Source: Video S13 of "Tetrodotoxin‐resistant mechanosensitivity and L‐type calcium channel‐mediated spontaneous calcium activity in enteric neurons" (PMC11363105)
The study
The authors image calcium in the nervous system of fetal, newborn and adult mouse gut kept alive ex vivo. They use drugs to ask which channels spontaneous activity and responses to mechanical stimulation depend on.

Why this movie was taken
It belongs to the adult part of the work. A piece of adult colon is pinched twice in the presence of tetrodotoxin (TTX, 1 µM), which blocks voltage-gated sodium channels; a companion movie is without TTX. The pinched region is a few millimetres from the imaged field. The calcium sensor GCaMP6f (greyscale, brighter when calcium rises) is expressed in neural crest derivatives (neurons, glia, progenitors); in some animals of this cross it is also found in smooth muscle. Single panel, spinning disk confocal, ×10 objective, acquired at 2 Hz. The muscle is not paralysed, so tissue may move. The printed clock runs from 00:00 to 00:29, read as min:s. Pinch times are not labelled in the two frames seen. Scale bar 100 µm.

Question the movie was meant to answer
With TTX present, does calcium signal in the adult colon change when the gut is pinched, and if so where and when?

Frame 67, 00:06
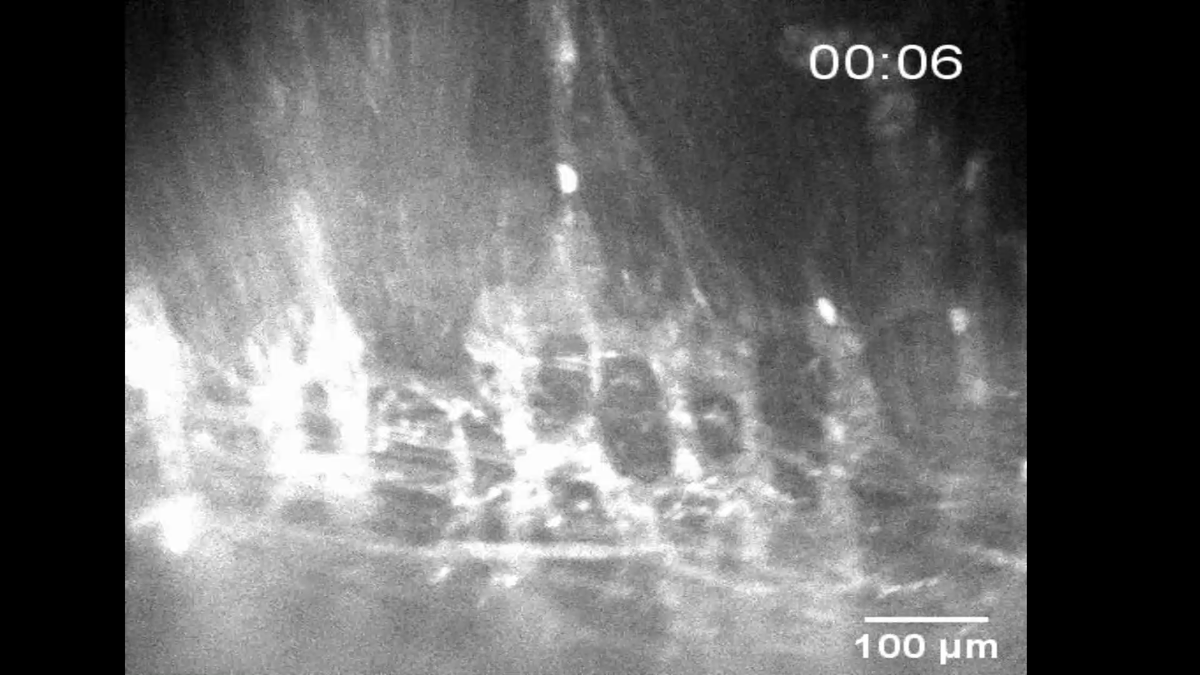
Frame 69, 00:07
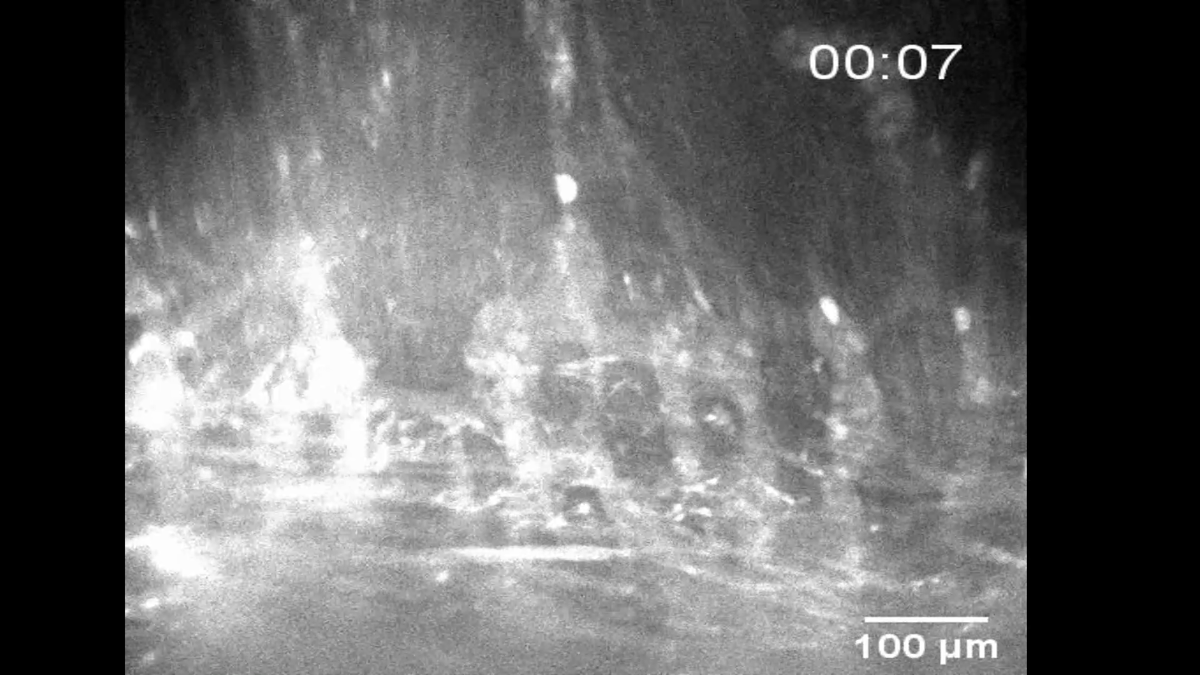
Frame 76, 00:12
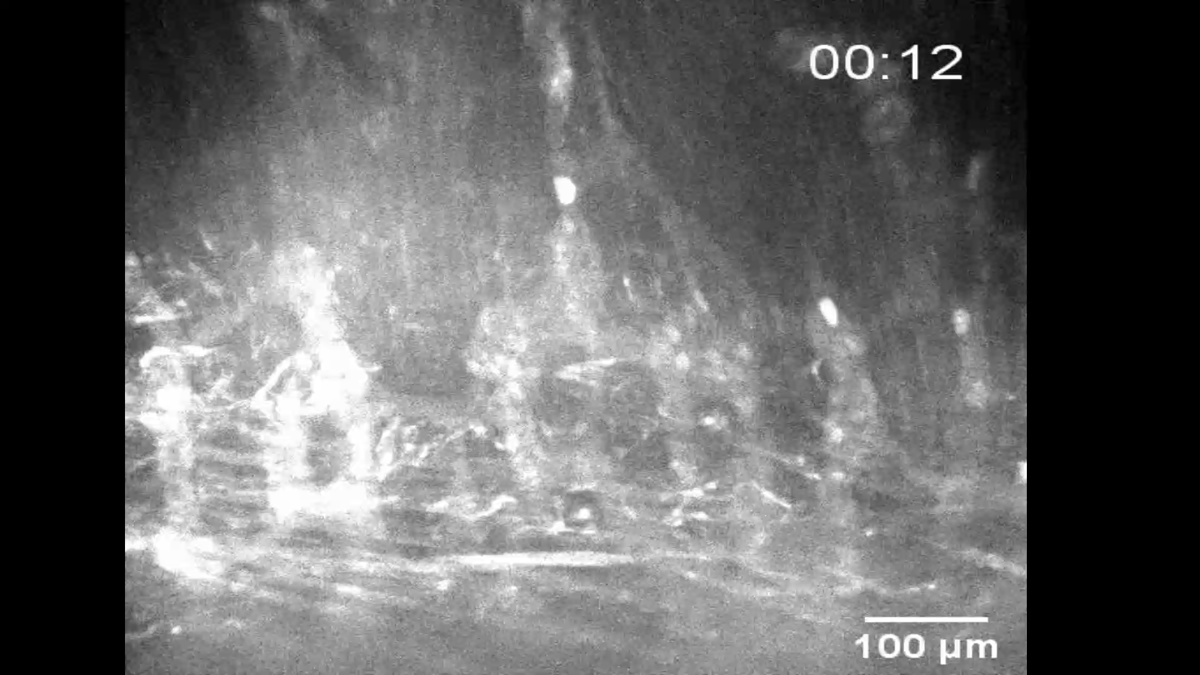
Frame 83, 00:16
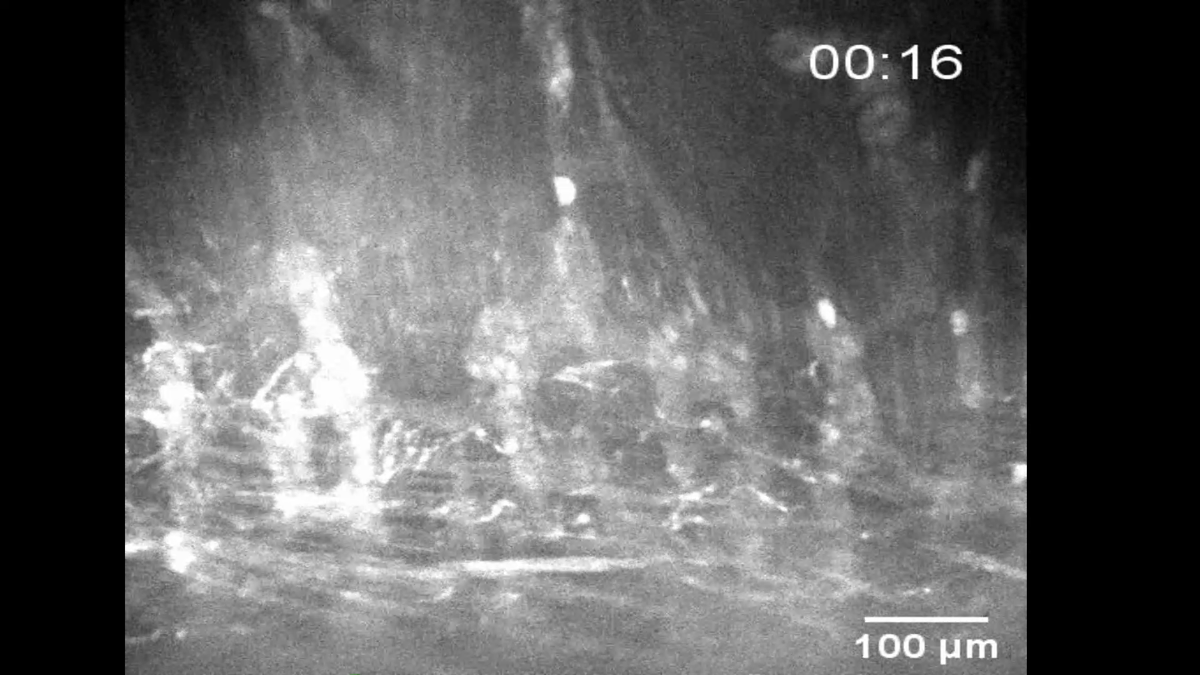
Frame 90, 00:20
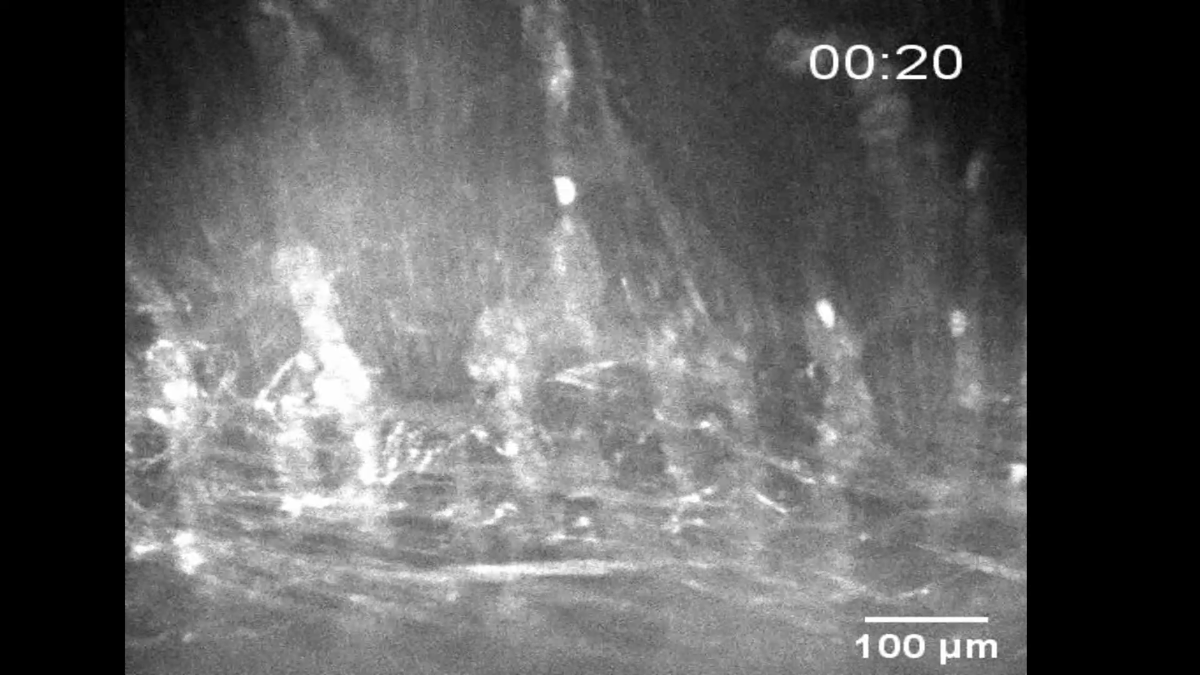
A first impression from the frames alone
One fibre shows repeated local calcium transients under TTX at separate sites. The earlier notes record brightenings near 00:09, 00:12-00:13 (moving about 20 µm in roughly a second), 00:16-00:17, 00:18-00:19 and 00:21-00:22, with near and far stretches acting separately while the neighbouring thick fibre stays steady. Independent sites and slow movement suit local store-driven calcium release in a muscle cell, glial process or nerve process better than a conducted spike (inference). The activity lies next to a ganglion that barely responded, so it need not be part of the pinch response.

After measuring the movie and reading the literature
Thin muscle-layer fibre flickers locally despite nerve block
With nerve spikes blocked by TTX, one thin fibre in the muscle layer of a piece of adult mouse colon lit up at least four times, twice at each of two separate stretches, with the light creeping along at roughly 20 µm per second; at least two other thin elements in the same movie also flickered more than once.

What was not tested comes first: the cell was not identified, no store or L-type blocker was used in this field, and no second adult TTX movie exists to repeat it. All that follows rests on one field.

Adult colon in TTX was pinched a few millimetres away and the ganglia brightened, chiefly on the left. The first reader noticed a thin fibre in the muscle at lower right that kept lighting up in pieces.

It is real. A kymograph corrected for drift shows two active stretches with four firm events: right at frames 77-79 and 87-89, left at 84-85 and 92-93. Frame 71 is weaker, no larger than the worst of 54 displaced paths. Both right events start at the same place; both left events start at the far left. Spread is visible in four of four, roughly 20 µm/s, coarse at 2 Hz. The stretches fire at different times (correlation -0.07). The thick neighbour and a bright node on the fibre stay steady.

The fibre is not alone. Of four other thin elements checked late in the movie against 237 displaced paths, two repeat (five and two bright frames), one fires once and one fails. That is fewer than I first wrote.

The reader's case against a conducted spike is sound. Release from stores is inference. The fibres cross the ganglia as longitudinal muscle would (inference) and the cross sometimes labels smooth muscle, so muscle or an interstitial cell leads at about 55%, a nerve process 25%, glia 15%. Two overlapping fibres could mimic two sites in one cell.

The reader suggested the activity need not belong to the pinch response. That is undecided. In the bottom strip, matched ten-frame windows gave 1 spot before the pinch and 7 to 14 after. This leans toward the pinch, but the later windows are noisier, brighter and at a changed focus. The right stretch was silent for ten frames before, yet also for the last sixteen; the left was hidden by the scale bar.

The paper does not describe it; Figure 5b marks ganglia only. The nearest opened result is multi-site, random firing of interstitial cells in mouse colon muscle, raised by TTX. Against that match, events here are rarer, and longer and slower than in their intestinal relatives. None of three other adult movies gave a clear example, though mostly at another depth. Faster imaging at higher magnification, a longer baseline, SERCA and L-type block, and staining for muscle, KIT, glia and nerve would settle it.

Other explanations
(a) Neural-crest nerve process with TTX-resistant local calcium, about 25%. FOR: targeted lineage, steady bright node and beaded look. AGAINST: slow spread and two separate stretches exclude a conducted spike, not local axonal release.
(b) Intramuscular glial process, about 15%. FOR: targeted lineage, slow local events. AGAINST: no marker; no matching open report found.
(c) Movement, focus or compression artefact, under 5% for the main fibre. AGAINST: small drift, steady node and neighbour, displaced paths.
(d) Two overlapping fibres giving the left and right events, about 25% whichever cell type is right. FOR: fork near x 905-935 in frame 78. If so, 'independent sites in one cell' fails.
(e) Pinch-evoked rather than ongoing: undecided, and the evidence leans slightly toward more firing after the pinch. Main fibre: right stretch silent in 10 of 10 pre-pinch frames, but also in the last 16 frames; left stretch hidden by the scale bar. Bottom strip, same method and window length: 1 candidate spot before, then 14, 13, 8, 7, 7 in five post-pinch windows; those windows overlap in part, and they are noisier (sd 5.8 falling to 3.6, against 3.0), brighter and at a changed focal position, so this is not proof. It counts against assuming the activity is independent of the pinch.

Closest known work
Nearest: PMC6416298 (passages read). Intramuscular ICC of mouse proximal colon, GCaMP6f, x60: transients from multiple sites along single cells, stochastic, 97 rising to 169 per min in TTX. Same: mouse colon, intramuscular slender cells, TTX, separate sites. Differs: ICC-specific reporter, far more frequent events, no pinch. Left as new: only that such events appear in an unidentified thin fibre in a neural-crest reporter movie, with slow 20-40 µm spread.
PMC7316801 (passages read): anal-sphincter Type I ICC-IM, asynchronous multi-site local transients, unaffected by nifedipine, abolished by CPA; different organ.
PMC5900014 (passages read): small-intestinal ICC-DMP, 189 ms, 11 µm, 71 µm/s, about 5 sites per cell; faster and smaller.
PMC4639702 (passages read): GCaMP3 in colon neurons and glia; says fibre activity could not be resolved at low power; no match in passages read.
PMC7806270 (abstract only): submucosal ICC networks.
Drumm 2019 J Physiol, colonic ICC-IM, is cited in PMC7316801 but was not in the open search; it may be closer still.

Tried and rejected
Tissue slip or focus: rejected for the main fibre. Noise: rejected for the 4 firm events, not for frame 71 or 98 taken alone. Conducted spike along the whole fibre: rejected. 'Only one fibre': rejected, B and D repeat, C fires once late. My first claim that at least four other elements repeat: withdrawn, A failed and C had one late event above 24. Strict rhythm: not claimable, two right events 10 frames apart then none in 16. Pinch causation: not decidable. Replication: no clear case in S12, S14, S15; weak test.

